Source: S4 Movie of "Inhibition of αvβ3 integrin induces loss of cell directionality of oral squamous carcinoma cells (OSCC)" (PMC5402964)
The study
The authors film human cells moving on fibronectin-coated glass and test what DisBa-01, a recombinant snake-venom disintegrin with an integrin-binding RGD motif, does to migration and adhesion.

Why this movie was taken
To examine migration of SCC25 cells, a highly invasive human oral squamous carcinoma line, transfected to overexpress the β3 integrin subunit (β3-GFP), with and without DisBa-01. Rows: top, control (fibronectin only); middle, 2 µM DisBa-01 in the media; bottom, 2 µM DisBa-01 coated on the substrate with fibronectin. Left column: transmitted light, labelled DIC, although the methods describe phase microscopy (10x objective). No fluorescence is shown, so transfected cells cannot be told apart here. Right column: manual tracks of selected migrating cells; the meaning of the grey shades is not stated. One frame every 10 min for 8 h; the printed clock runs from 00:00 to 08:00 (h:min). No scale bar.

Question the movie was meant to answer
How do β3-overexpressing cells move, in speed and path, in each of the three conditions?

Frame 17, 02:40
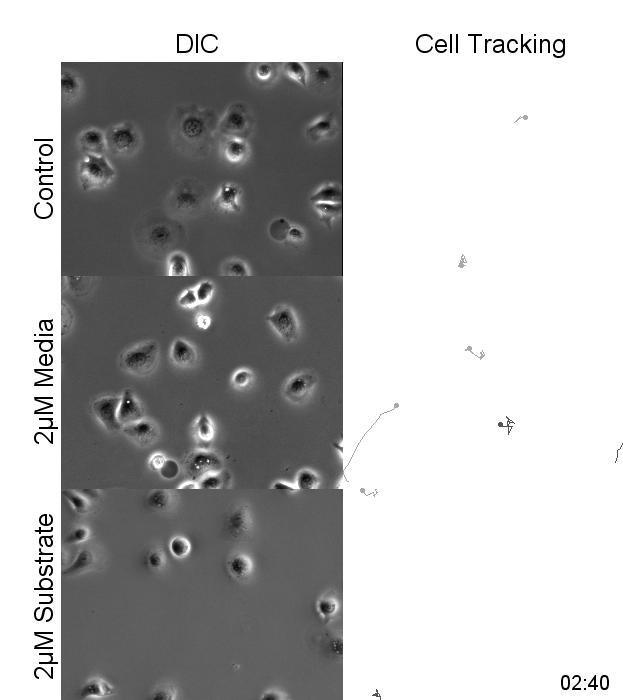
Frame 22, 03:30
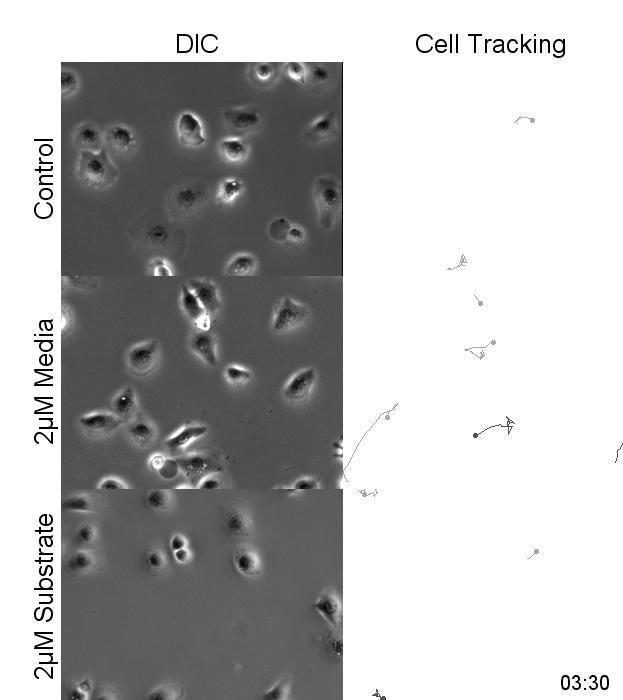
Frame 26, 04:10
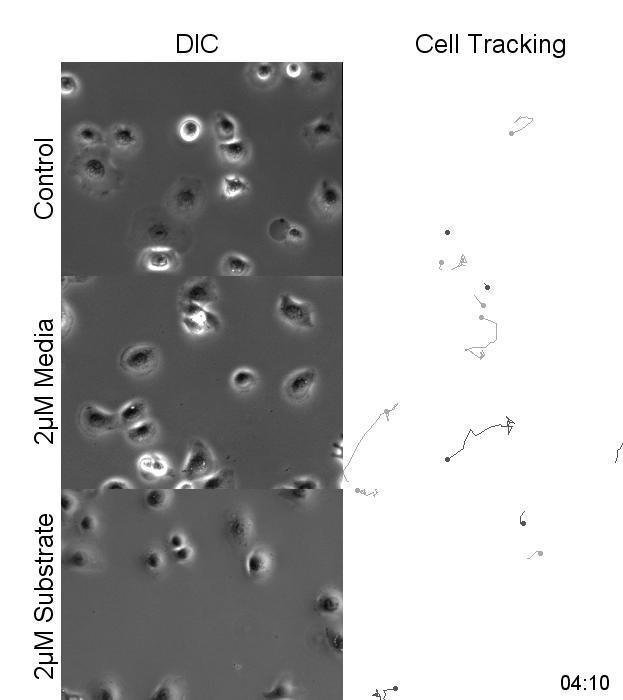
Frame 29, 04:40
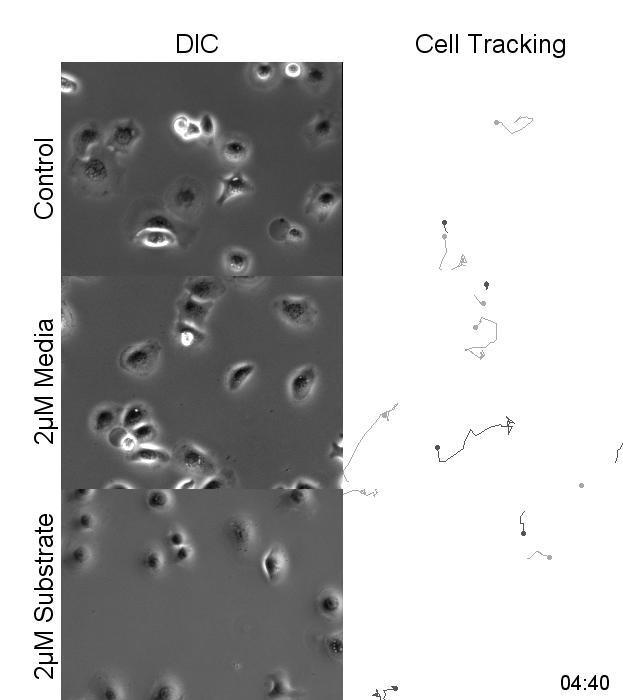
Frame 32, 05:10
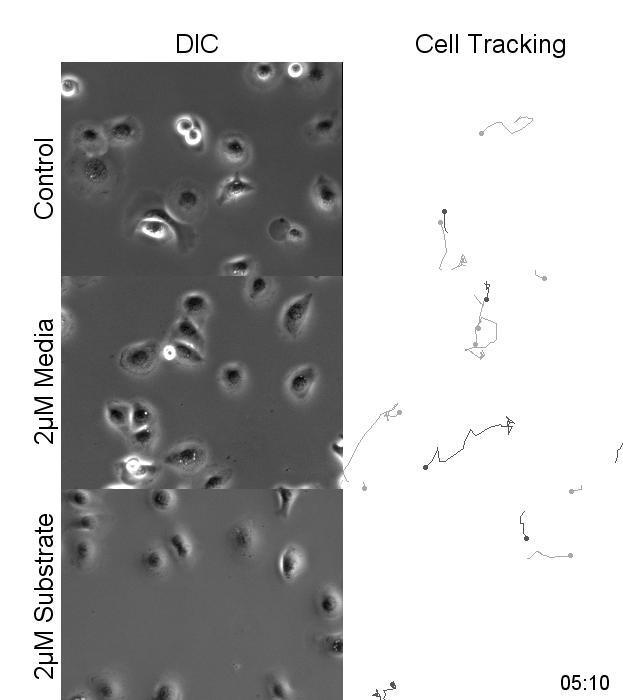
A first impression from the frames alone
A file of live cells pushes a corpse ahead of it, and two dead-looking bodies are brought together. From about 04:10 to 05:40 the blebbed ball sits at or beside the front of the advancing three-cell file and is displaced about two body lengths. The other corpse also shifts when live cells touch it. The two bodies start nearly five body lengths apart at 02:10 and end less than two apart. Cargo stuck to a lamella usually moves rearward with actin flow, so a load kept at the front suggests pushing, or capture at the leading edge without ingestion. RGD-bearing bridges such as MFG-E8 join αv integrins to dying cells, so a soluble RGD competitor could leave corpses bound or bumped but not eaten. That mechanism is a guess.

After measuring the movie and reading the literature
Crawling cancer cells move dead-looking neighbours
In one film, two of two dead-looking cancer cells were moved one and a half to three cell widths by live crawling neighbours, and one of them passed from the front to the back of its neighbour, which hints at sticking as well as pushing, though this was not tested.

What cannot be settled here comes first. There is no death dye, no view from the side, no inert bead and no large corpse touched by cells in an untreated row. Death, adhesion, failure to ingest and any role of DisBa-01 are therefore untested. The one coupling test I ran on body A failed: its steps followed its neighbour's with r 0.27, below the best time-shifted null of 0.46.

The movement itself is real. Two of two dead-looking bodies in the soluble-drug row were displaced. B, blistered from frame 8, shifts 1.2 px over 140 min, then covers about 96 px of looping path in under two hours once an elongated cell reaches its bright core. A, which blebs at frame 14, moves 68 px, about 2.3 cell lengths, between 04:10 and 05:40. A blistered body in the control row stays within 2 px for eight hours, so drift is a poor explanation. A and B start 147 px apart and end 62 px apart, 4.9 to 2.1 cell lengths, slightly short of the first reader's claim.

Touch alone is not enough. A hardly moved while live cells abutted it at frames 20-26, and B hardly moved in contact at frames 36-49.

'Pushed ahead' holds for A only early. Relative to its nearest cell's motion it was in front or front-side in 7 of 7 frames 28-34, at the flank at 36-38 and behind in 7 of 7 frames 40-46, at a steady 14 ± 2 px. The argument from a load kept at the front therefore fails. Sticking explains the trailing stage most simply, and B going up and then down beside its neighbour fits too. But several cells touch A late and one could be shoving it from behind.

Comparison is thin and mixed. In S2, on DisBa-coated glass without transfection, one bright cell that later looks dead travels with a neighbour. It trailed while it was still spread and probably alive, and led in 4 of 4 intervals once it looked dead, which favours pushing. In the untreated S2 row one small bright body touched by cells stayed put. A drug effect is neither shown nor excluded.

The source paper does not mention dying cells in the text searched, and Figs 1, 5 and S1 do not show them. The nearest paper opened reports astrocytes adhering to and gathering dead cells. What is left as new is one small carcinoma example, with a front-to-rear change in one body. I rate it an ordinary by-product of cells crawling among loosely attached dying neighbours.

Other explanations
1) Pushing alone, by one or several neighbours: fits A at frames 28-34 (7 of 7 in front) and the S2 body at 34-49 (4 of 4 ahead); for A at 40-46 it needs a second cell pushing from behind, which is possible. About 0.28. 2) Capture at the leading edge and retention there: A ends behind (7 of 7 frames 40-46). About 0.03. 3) RGD competitor blocks MFG-E8/αv engulfment, leaving bodies bound but uneaten: cannot be tested here. Two soluble-drug bodies, no corpse seen eaten in the control row, and no large corpse contacted in any untreated row. A pair also travels on DisBa-coated glass, but DisBa is present there too. One small bright body in the untreated S2 row was touched and stayed put, so a drug effect is not excluded. About 0.04 as cause. 4) Drift, flow or frame errors: about 0.02; static bodies speak against it. 5) Bodies alive and crawling: about 0.03; they look blebbed or blistered, but there is no death marker. 6) Internalised and carried inside: not resolvable late (A overlaps a cell at 42-49); would be a variant of sticking.

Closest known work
PMC3312890 (opened, passages only): astrocyte processes adhere to dead cells, gather them towards the cell body and engulf them; a neuron pulls an adhered dead cell to its body. Same: time-lapse, non-professional cells, dead cells stuck to and moved, several gathered. Differs and left as new: carcinoma cells that crawl along with the body, no ingestion seen, and a front-to-rear change in one body. Not opened, search abstracts only: PMC11390485 (tissue cells digest neighbouring corpses); PMC4728319 (integrin needed for epithelial engulfment in fly ovary); PMC3709889 (MFG-E8 bridges apoptotic cells for macrophages). Searches on transport, pushing, particles and tumour cells gave no paper on carcinoma cells carrying corpses. Cooperative epithelial pushing of apoptotic targets is recalled from memory but was not found: a lead only.

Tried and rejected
Automatic bright-peak tracking of B jumped to a live cell at frames 25-32 and was replaced by hand seeds with centroid refinement. Speck trackers and phase correlation for drift in the middle row gave nonsense; template matching of the control body worked. The automatic track of the S2 control small body jumped to a daughter cell after frame 28; the images show it static. Step correlation for A did not beat its shift null. My earlier reading that contact alone triggers movement was dropped: both bodies sat still while touched for a time. A ring-like body riding a cell in the coated row could be a vacuole and was not counted. A dying daughter beside a neighbour in the coated row moved only about 10 px in 90 min.

